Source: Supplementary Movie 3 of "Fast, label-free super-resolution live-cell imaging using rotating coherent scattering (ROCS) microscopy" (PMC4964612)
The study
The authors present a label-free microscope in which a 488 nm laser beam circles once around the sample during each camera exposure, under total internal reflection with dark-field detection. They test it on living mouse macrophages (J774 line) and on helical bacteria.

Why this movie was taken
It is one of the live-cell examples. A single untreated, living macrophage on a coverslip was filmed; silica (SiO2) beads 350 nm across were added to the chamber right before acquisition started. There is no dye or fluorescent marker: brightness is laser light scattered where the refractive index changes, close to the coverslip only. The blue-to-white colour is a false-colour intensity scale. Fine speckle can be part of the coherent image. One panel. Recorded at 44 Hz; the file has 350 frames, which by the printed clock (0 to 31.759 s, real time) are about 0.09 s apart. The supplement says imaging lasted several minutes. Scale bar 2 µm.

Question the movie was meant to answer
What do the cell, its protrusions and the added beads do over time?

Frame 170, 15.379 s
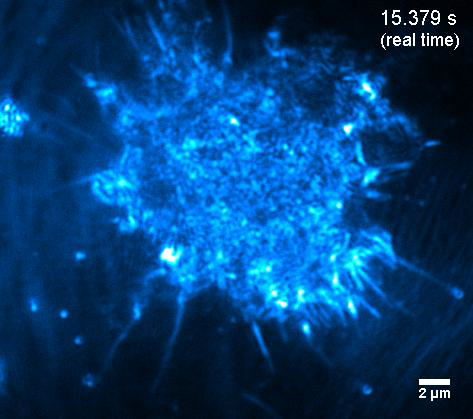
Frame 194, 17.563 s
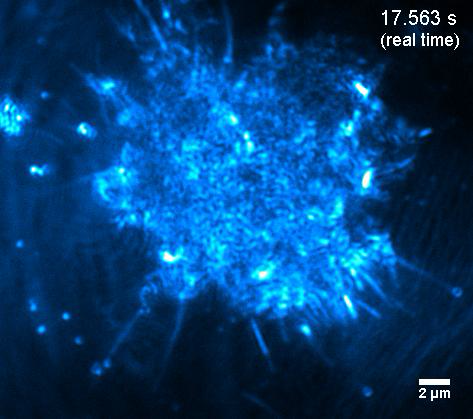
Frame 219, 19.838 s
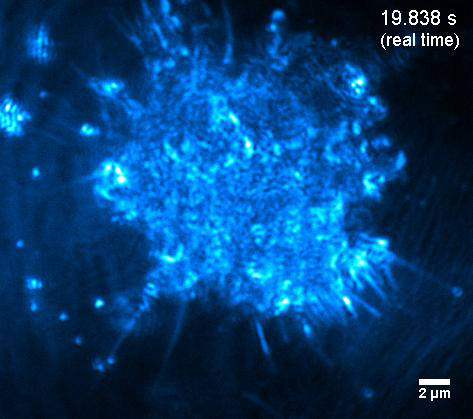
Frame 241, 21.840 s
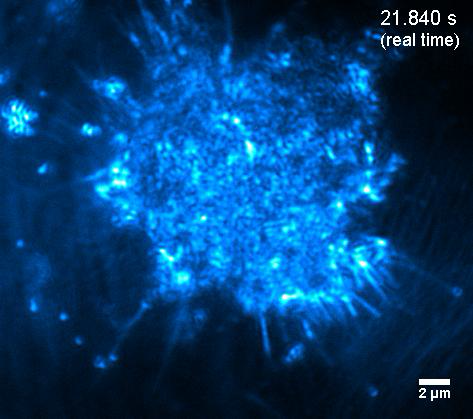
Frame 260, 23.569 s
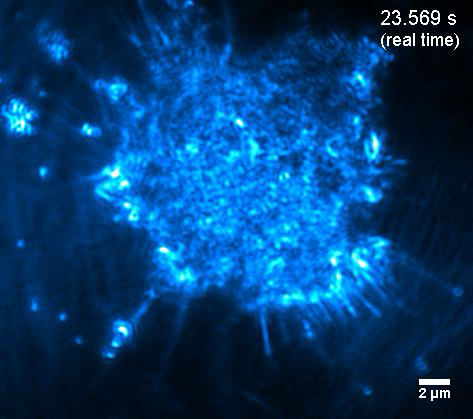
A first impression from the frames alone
Filopodium base coils into loops while cargo advances, then straightens before the fast haul. The frames show the shaft's base winding into small loops by about 17–18 s, still coiled near 20 s and nearly straight by 21.8 s. The bead hardly advances late in the coiled phase and moves fastest after straightening. Helical buckling by twisting actin is described in other cells (PMC8960877). The order of coiling, stall and fast haul suggests the base may store slack or torsion and then release it. One cycle cannot establish cause, and an out-of-plane bend can look like loops near the glass.

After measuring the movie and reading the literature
Looped filopodium base straightens before beads restart
In one filopodium of one macrophage, the base crumpled into loops while two beads were carried inward, the beads then stopped for about three seconds, and they set off again shortly after the loops had disappeared, which may be coincidence.

The observation holds for one filopodium, in one cell, through one cycle. The test the interpretation needs, a frame-by-frame link between coiling and bead speed, came out negative, so the cause is left open.

At the lower left of Movie 3 a filopodium carries two silica beads toward a macrophage. From frame 186 a blurred upright club at its base sharpens into a hook, then an elbow and ring, and by frames 228-232 two small loops. At 236-241 it is nearly straight. Drift, splicing and saturation do not explain this, and the neighbouring shaft under the same light stays much straighter (median wiggle 34 nm against 110-150 nm). The club was probably partly off the glass, so true lengths are unknown.

Both beads stop at frame 205 and restart at 238. During these three seconds the outer bead moves at only 0.02 um/s. Loops fade at frames 229-236, by three of four measuring axes and by hand tracing. So straightening came shortly before the restart, as the first reader said.

Several measurements speak against a causal reading. The beads moved at 0.3-0.48 um/s while the base was already coiled. Coiling and speed are uncorrelated overall (rho -0.07), and the negative trend after frame 206 is no stronger than time-shifted data give (p = 0.37). The traced excess length did not fall steadily. The first kink and the beads did not keep the same speed. A kink returned at 243-252 while the beads kept going. In Movie 1 a bead moved along a shaft whose base branches stayed folded.

Movie 1 does show that such folds are real: several strands turn serpentine as the lamella withdraws and stay so for about 90 s. None of five other movies shows the full sequence. Movies 2, 9 and fixed Movie 12 have mostly straight or gently bent shafts.

The simplest reading is slack: a shaft carried inward, or left by a moving margin, buckles near the cell and is later drawn in. Torsion, force and stored energy are untested. Coincidence with an ordinary pause in transport is about as likely.

The paper describes bead transport and pauses, but I found no comment on coiling, although Fig. S5 shows a serpentine strand. Coiling of filopodia with pulling is published in other cells (PMC8960877). What remains is one timed example in a macrophage. Scoring stall, coil and restart over many bead-carrying filopodia, in 3D, would settle it.

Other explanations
(1) Coincidence of an independent pause of transport and a change at the base: about 45 %, not excluded with one event; discontinuous transport in J774 is already cited by the authors.
(2) Twist-driven helical buckling (PMC8960877): about 15 %; the two-loop form at f228-232 fits, but no rotation or handedness can be read. Movie 1 folds look planar and zigzag.
(3) Slack left by movement of the cell margin: about 25 %; serpentine strands in Movie 1 appear as the lamella withdraws and last about 90 s. The local margin in Movie 3 could not be measured (threshold test unusable).
(4) Loops are interference or the shaft lifting off the glass: pure artefact about 10 %. For: the earlier club is blurred, and loss of loops could be tilt out of the light layer. Against: loops evolve smoothly over more than 40 frames, and the neighbour shaft under the same light has a median wiggle of 34 nm. Error in absolute length is likely.
(5) Passing free beads push the shaft: they cross at f184-190 and f252-260, not at the restart.
These overlap and do not sum to 100 %.

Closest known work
PMC8960877 (opened, passages) is nearest: filopodia coil and helically buckle, attributed to actin twist, while pulling on a trapped bead; tracer beads move inward at 150 +/- 131 nm/s. Same: coiling with retrograde bead movement and apparent shortening. Differs: tethers or collagen, not macrophages; no stall ending with uncoiling in the passages read. What is left as new is only that order of events, seen once.
PMC8975811 (opened, passages): same method in J774; tip search-and-tumble and fast retrograde flow after latrunculin; no base coiling in the passages read.
PMC3605414 (abstract only): theory of helical fibre bundles in filopodia. PMC3791455 (abstract only): macrophage hook-and-shovel. Kress 2007 and Leijnse 2015 known only from reference lists, not opened.

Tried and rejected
Splicing, drift and saturation as causes. Coil amount against bead speed: not significant against circular shifts. Neighbour-shaft wiggle against speed gave rho 0.47 (p = 0.12) over f190-249 and 0.33 with shift p = 0 over f186-206, so short windows of this statistic can look significant without meaning. Position correlation of bead and kink (r = 0.97) is not evidence, since both drift inward; the earlier velocity r = 0.41 had a p value that ignored smoothing and fails the shift test. The kink track jumps at f206-220. Uptake-rate match withdrawn. Bead tracking from a fixed start lost the bead before f132 and merged both after about f292. Margin threshold unusable. Storage of torsion: no rotation signal.

